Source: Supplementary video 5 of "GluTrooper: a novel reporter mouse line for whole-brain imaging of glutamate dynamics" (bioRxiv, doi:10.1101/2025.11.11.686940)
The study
The authors made a knock-in mouse that expresses the glutamate sensor iGluSnFR3 after Cre recombination, crossed it with Emx1-Cre mice (excitatory neurons of cortex, hippocampus and olfactory bulb), and test it at several imaging scales.

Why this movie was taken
It belongs to the widefield imaging of awake, head-fixed mice through the intact skull under three-wavelength LED light. Top row, three greyscale maps of the cortex: iGluSnFR3 (extracellular glutamate), Green IOS and Red IOS (intrinsic optical signals reflecting blood haemoglobin and its oxygenation). Bottom right: camera view of the mouse, with a clock. Bottom left: an unlabelled blue trace with a white line marking the current time; what it measures is not stated. The protocol is 50 s baseline, then blocks of 10 s touch to the left whisker pad (2 Hz) and 20 s rest. The clip runs from 42.95 s to 1 min 4 s, about 0.05 s per frame. No scale bar or grey scale is shown; left and right are not marked.

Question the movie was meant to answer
Do the glutamate and blood signals over the cortex change around whisker stimulation, and if so where and when?

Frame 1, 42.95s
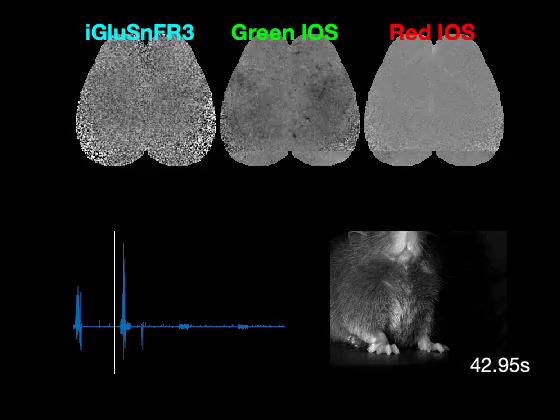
The awake mouse is in its pre-stimulus baseline, about 7 s before the first scheduled touch, and sits with its forepaws down and no whisker stimulator visible.

Excitatory cortical neurons carry iGluSnFR3 on their surface, so the sensor should brighten when synapses release glutamate nearby and fade as transporters on astrocytes and neurons clear it. Touch on the left whisker pad normally travels through brainstem and thalamus to the barrel cortex of the right hemisphere, then spreads to motor cortex and across the callosum. Active tissue then dilates its arterioles over a second or so; green light mainly reports total haemoglobin, while red is weighted toward deoxyhaemoglobin. The experiment therefore asks whether glutamate rises first and blood follows.

At this moment glutamate shows no organised regional activity: its map is fine speckle, coarsest at the lateral and posterior margins, where low signal probably amplifies noise. The blood is less uniform. Green IOS has diffuse darker patches over both hemispheres, while Red IOS is nearly even. No grey scale is given, so the patches could mean either more or less haemoglobin. Without a stimulus, this bilateral pattern most likely reflects spontaneous vascular fluctuation, perhaps following arousal or earlier activity. The unlabelled trace is flat here, with a large burst soon after.

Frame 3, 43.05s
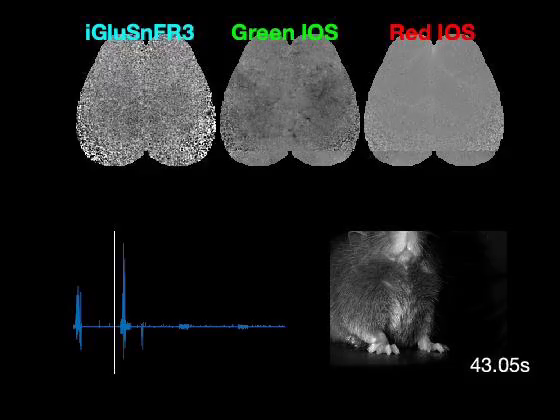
Excitatory cortex may be drifting through a weak spontaneous fluctuation, but nothing yet qualifies as a regional glutamate event. Over 0.1 s the frontal part of the iGluSnFR3 map becomes slightly paler on both sides, including the frontal midline that was darker before, while the medial posterior cortex stays a little greyer. In awake mice, broad bilateral waves of synaptic activity do occur at rest, and iGluSnFR3 is fast enough to follow them at this frame rate. The difference is close to the speckle, however, so noise or imperfect correction for blood absorption could also produce it; it would need to persist or travel to be convincing.

The blood maps hold their pattern, with the same darker Green IOS patches over both hemispheres and an even Red IOS. That fits haemoglobin changing over seconds, and the patches therefore reflect something slower than this interval. The mouse remains still, with no touch.

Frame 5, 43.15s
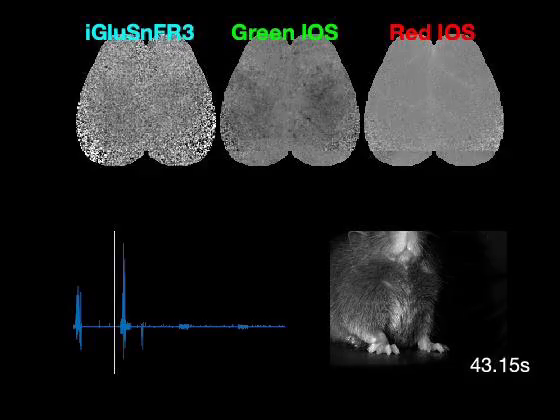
The resting frontal cortex holds its weak glutamate difference a little longer. The paler frontal iGluSnFR3 seen on both sides at 43.05 s is still there at 43.15 s, about as strong, over slightly darker central cortex. Independent speckle noise would not keep the same bilateral shape over several frames, so a small spontaneous rise in frontal synaptic release is now more plausible. It has not travelled, however, and residual blood or movement signal could also last this long.

Midway through the interval, the lateral cortex of one hemisphere looked paler beside a darker medial patch, but this was gone 0.05 s later. Synaptic glutamate is cleared within milliseconds and iGluSnFR3 is fast, so a brief local release could look like this. A single-frame change next to the noisy lateral margin, however, does not establish one.

The darker Green IOS patches stay over both hemispheres and Red IOS stays nearly even, so the vessels show no new regional response. That is expected this soon, since any vascular response to such a brief release would lag by about a second. The mouse remains still and untouched.

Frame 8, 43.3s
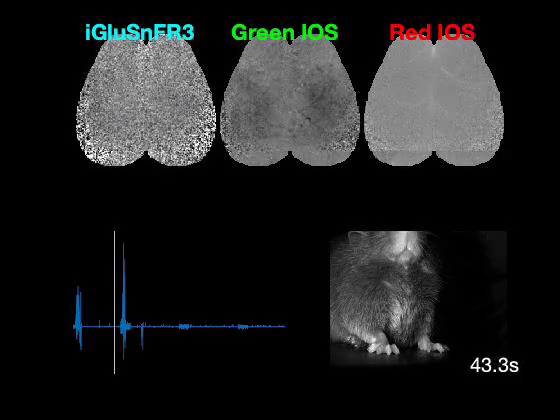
The resting frontal cortex loses its weak glutamate difference. The paler frontal iGluSnFR3 lasts until about 43.2 s and is nearly gone by 43.25 s, so it stayed up for roughly 0.2 s. As it ends, iGluSnFR3 becomes slightly darker across both hemispheres for about 0.1 s, then paler again by 43.3 s, most clearly along the frontal midline. Synchronous synaptic input could change both hemispheres together, but this later flicker has no regional spread. The midline lies over the superior sagittal sinus, so pulsing blood or slight brain movement, incompletely corrected, is at least as likely as neuronal release. A mouse heart beats roughly ten times per second, too close to the sampling limit here to test this.

The large vessels are slightly easier to make out in Red IOS, where the frontal midline and a thin oblique branch are paler than the tissue. They were already faintly visible at 43.15 s, so the change is small and could come from deoxyhaemoglobin or from vessel movement. The Green IOS patches persist, perhaps slightly deeper, and the untouched mouse stays still.

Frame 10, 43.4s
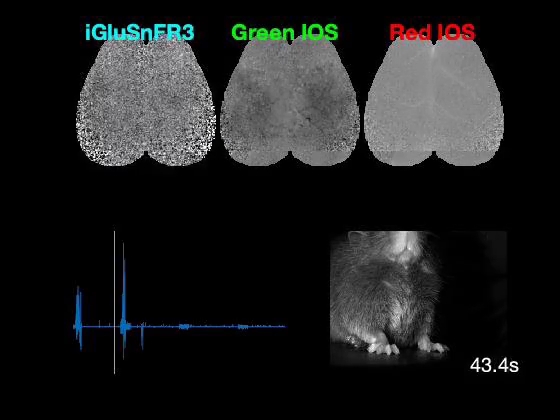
The resting cortex shows no regional glutamate release in this 0.1 s. The paler iGluSnFR3 signal at 43.3 s was not sustained: both hemispheres darkened slightly within 0.05 s and stayed there at 43.4 s, without a focus or spread. A one-frame change over the whole map, strongest over the midline sinus, favours residual blood or movement signal over a wave of synaptic activity.

The vessels are also essentially unchanged. The midline sinus and the oblique branches, probably veins draining toward it, are a little paler than the tissue in Red IOS, with about the same contrast as at 43.3 s. Blood volume and oxygenation usually shift over seconds, so this stability is expected and gives no evidence for pulsing vessel calibre. The broad Green IOS patches persist, so the slower blood-volume pattern has not reorganised. The mouse remains still and untouched.

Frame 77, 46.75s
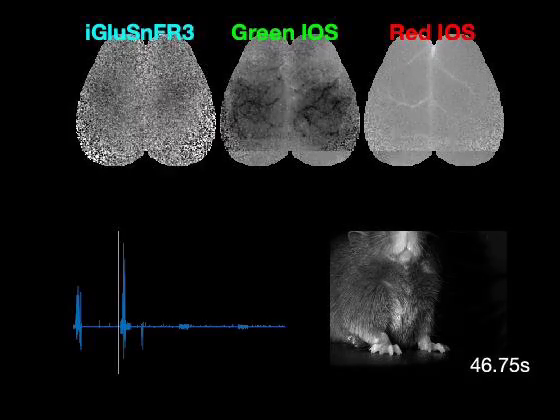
The frontolateral cortex of both hemispheres releases glutamate in repeated spontaneous bursts before any touch. iGluSnFR3 brightens there at about 44.85 to 45.3 s, 45.85 to 46.15 s and 46.45 to 46.7 s, usually more in one hemisphere, and fades between bursts. The mid-lateral cortex often darkens in the same fractions of a second, which is too quick for blood alone and fits a shift of synaptic drive from somatosensory toward frontal, probably motor or orofacial, areas.

The blood changes more slowly. After a slight early rise, the Green IOS patches deepen from about 44.5 s in the central and posterior parts of both hemispheres, with branching surface vessels dark within them, while the Red IOS midline sinus and its tributaries become paler. The build-up over 2 s rules out pulsation. With no grey scale, this could be constricted arterioles with less haemoglobin and slower flow leaving more deoxyhaemoglobin in the veins, or the reverse, dilation with washout. The dips of glutamate over the darkening territory slightly favour the first.

The mouse is not perfectly still: its trunk shifts briefly at about 43.6 and 45.4 s with the paws in place. Small body movements are known to drive much of the spontaneous blood signal in awake mice (PMC8802326), so such fidgets may contribute.

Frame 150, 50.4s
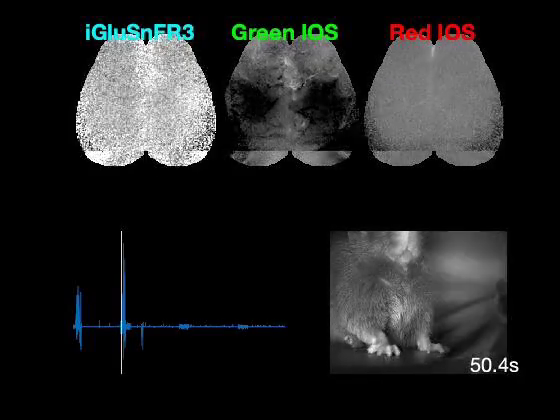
The first touches evoke synaptic glutamate release in what is probably the barrel cortex. The brush enters the view at about 49.7 s and again at 50.15 s, and each time iGluSnFR3 brightens as a compact lateral focus in one hemisphere 0.15 to 0.2 s later, at 49.85 to 49.9 s and 50.3 to 50.35 s. The frontal cortex of that hemisphere brightens more weakly one frame after the focus appears, as expected if activity spreads to motor cortex. The other hemisphere has no matching focus, which fits crossed thalamocortical input to the right hemisphere, although the sides are unmarked. Green and Red IOS show no such focus. The map-wide brightening at 50.4 s, with dark Green IOS margins, is probably stray light from the moving brush.

Before touch, frontolateral cortex produced its strongest spontaneous burst, at about 46.9 to 47.5 s in both hemispheres. Green IOS then brightened over the same territory, more on the stronger side, peaking near 48.2 to 49 s. Active tissue normally gains blood after about a second, so brighter Green IOS probably means more haemoglobin. The very dark central cortex is then low in blood volume, and at 50.4 s touch has not yet changed it. The Red IOS veins began to fade around 49 s, before the brush, probably as frontal flow cleared deoxyhaemoglobin.

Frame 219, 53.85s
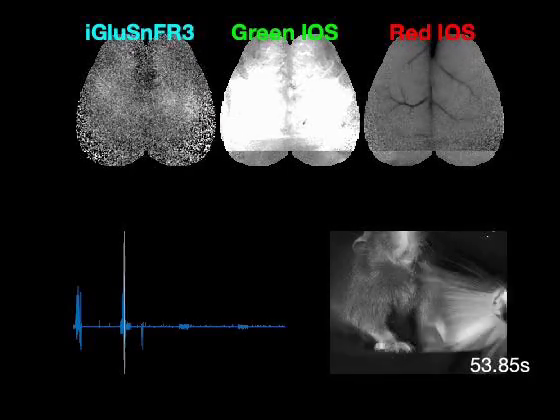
The cortex has answered touch and the movement that follows it with a large blood response. The mouse starts shifting its forepaws at about 50.55 to 50.65 s, after two sweeps, and iGluSnFR3 rises over mid-lateral cortex in both hemispheres at the same time, more in the stimulated one, and stays raised. Limb movement, its sensory feedback and arousal probably add this bilateral release to the touch response.

Green IOS starts to brighten at about 50.75 s, one second after the first touch, and faster in the stimulated hemisphere, where the gain over lateral cortex is about 1.6 times the other side's by 51.2 s. Both sides then saturate from about 52.2 s, so their peaks cannot be compared. The Red IOS sinus and draining veins turn darker than the tissue after about 51.1 s. With brighter meaning more absorption, this is functional hyperaemia with deoxyhaemoglobin washout. Arterioles in awake mice dilate about 0.6 s after locomotion begins (PMC7556878), so a rise only 0.2 s after visible limb movement suggests that touch, or arousal from it, starts the response; movement probably enlarges it.

Brief lateral glutamate foci keep following each sweep, as at 53.85 s. A separate, more medial focus at 53.55 to 53.8 s probably lies in limb cortex.

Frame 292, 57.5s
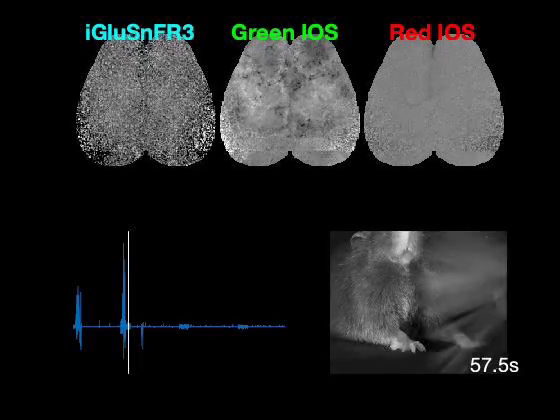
The cortex lets its large bilateral blood response subside while touch continues. The Red IOS sinus and draining veins are darkest at about 54.1 s and have almost merged with the tissue by 57.5 s. Green IOS leaves saturation last in central cortex, after about 55.5 s, and falls to a mottled pattern. If brighter means more haemoglobin, arterioles are returning toward resting tone and slower flow no longer washes deoxyhaemoglobin from the veins.

The bilateral mid-lateral iGluSnFR3 signal fades first, by about 55.2 s, and the main burst of the unlabelled trace has also ended. Green IOS is still very bright then, so the glutamate rise was not simply leaked blood signal. Release that falls about a second or more before the blood fits vessels following neurons. It also ties the extra activity to the movement and arousal of the preceding seconds.

The touch response itself persists. A compact lateral focus in the same hemisphere still follows the brush sweeps, for example at 57.45 s, but averages less than half its strength in the first five sweeps. Sensory adaptation could produce this; barrel-cortex neurons in awake mice also respond less to later touches in a sequence (PMC11405846). Weaker whisker contact after the change of posture is an alternative. Brush-locked stray light still flickers at the lateral margins, but equally on both sides.

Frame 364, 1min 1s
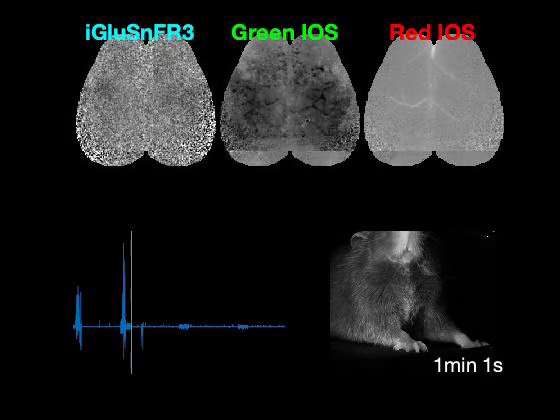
The cortical vessels have swung past their resting state into what is probably an undershoot. Green IOS falls steadily and becomes dark across the central and posterior cortex of both hemispheres, darkest along branching surface vessels, though less dark than just before touch. The Red IOS midline sinus and its tributaries turn paler than the tissue again from about 58.5 s and are bright by 1 min 1 s. If brighter means more absorption, constricted pial arterioles hold less haemoglobin, and slower flow with continuing oxygen use leaves more deoxyhaemoglobin in the veins. The different vessel trees in the two maps fit arterial volume and venous oxygenation, respectively. A similar state preceded touch, so this may equally be one phase of slow vasomotion, or recovery from movement, rather than a touch response.

The barrel cortex kept responding until the end. A compact lateral iGluSnFR3 focus still follows the last six sweeps on average, at about half its early strength, while blood volume falls. A small, repeated touch response is therefore not enough to hold up the large blood signal. The brush leaves at about 59.7 s and the foci stop. Faintly darker mid-lateral iGluSnFR3 on both sides then overlaps the dark Green IOS, so reduced release and imperfect blood correction are both possible.

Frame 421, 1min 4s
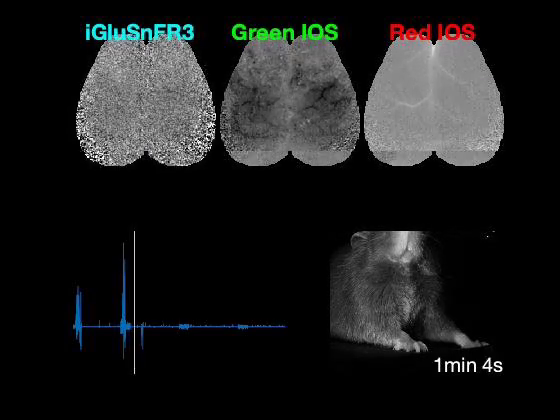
The cortical vessels are starting to recover, but about 4 s into rest they have not returned to an even state. Green IOS has become paler over frontal and posterior cortex, while central and lateral territories of both hemispheres stay dark along branching surface vessels. If brighter means more absorption, pial arterioles are probably regaining volume unevenly. In Red IOS some fine tributaries fade while the frontal sinus becomes still brighter and the large oblique veins stay bright. Deoxyhaemoglobin is therefore probably still leaving the tissue through the large veins, and the venous side lags behind the small gain in volume. Slow vasomotion remains equally possible, and the mouse is still.

Excitatory cortex is spontaneously active again. A compact lateral iGluSnFR3 focus appears at 62.2 to 62.3 s in the hemisphere that did not respond to the brush. Frontal cortex on that side brightens at about 63.1 to 63.45 s, then frontal cortex on both sides at 63.65 s to the end, weakly but over several frames. Release as brief and local as a touch response thus also occurs without touch, perhaps with self-generated whisker movement that the camera does not resolve. The darker mid-lateral patch flickers and is nearly gone at the end, although Green IOS there is still dark, so steady blood leakage is not a sufficient explanation.

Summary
Touch on the whisker pad should release glutamate in barrel cortex within tens of milliseconds; active tissue then dilates arterioles over about a second, and extra flow washes deoxyhaemoglobin from the veins. Before touch, frontolateral cortex of both hemispheres released glutamate in repeated bursts from about 44.85 s, strongest at 46.9 to 47.5 s, while central cortex lost Green IOS signal and Red IOS veins brightened. Green IOS rose over the same frontolateral territory about 1.5 s after the strongest burst, so brighter probably means more haemoglobin. The brush swept 23 times, every 0.44 s, between 49.7 and 59.7 s. Compact lateral glutamate foci followed the sweeps in one hemisphere, first at 49.85 s, and fell to about half their early strength. From about 50.55 s the mouse moved its paws and glutamate rose in both hemispheres until about 55 s. A large hyperaemia began at about 50.75 s, saturated Green IOS from 52.2 s, and was nearly gone by 57.5 s despite continued touch. By 1 min 1 s central cortex was dark in Green IOS again, with partial recovery by 1 min 4 s.

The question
Yes for glutamate, partly for blood. Averaged over sweeps, glutamate rises 0.15 to 0.2 s after the brush enters the view, as a lateral focus in one hemisphere, with no counterpart on the other side or in either blood map. Position and side fit right barrel cortex, although the sides are unmarked. A second, bilateral mid-lateral rise accompanies movement. Blood follows about 1 s after first touch, starting faster in the stimulated hemisphere, then becomes bilateral and strongest in central and posterior cortex. The early asymmetry favours a touch contribution, but movement and arousal overlap with it, and one block cannot separate them. Spontaneous glutamate events and blood swings also occur without touch, and brush-linked stray light contaminates the margins.

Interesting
First, touch may start the blood surge and movement enlarge it. Green IOS rises only about 0.2 s after visible paw movement, sooner than the roughly 0.6 s reported for arterioles at locomotion onset (PMC7556878), yet a full second after touch. The surge ends as the bilateral glutamate rise fades, although touch continues. Moderately sure. Compare touch blocks with and without movement, and regress paw motion and pupil size against both signals.

Second, the glutamate response adapts but does not vanish. The lateral focus averages about 40 grey levels in the first five sweeps and about 20 in the last six. Adaptation over touch sequences is known in awake barrel cortex (PMC11405846), but weaker whisker contact after the mouse shifts posture could look the same. Moderately sure of the decline, less of its cause. Track whisker bending sweep by sweep, across blocks.

Third, the spontaneous frontolateral burst shows local neurovascular coupling without touch: its glutamate map closely resembles the later Green IOS change. It is one event with earlier weaker ones, so confidence is low to moderate. Small fidgets are a known driver of spontaneous blood signals (PMC8802326). Record long unstimulated periods with whisker and face video, and measure the glutamate-to-blood lag region by region.

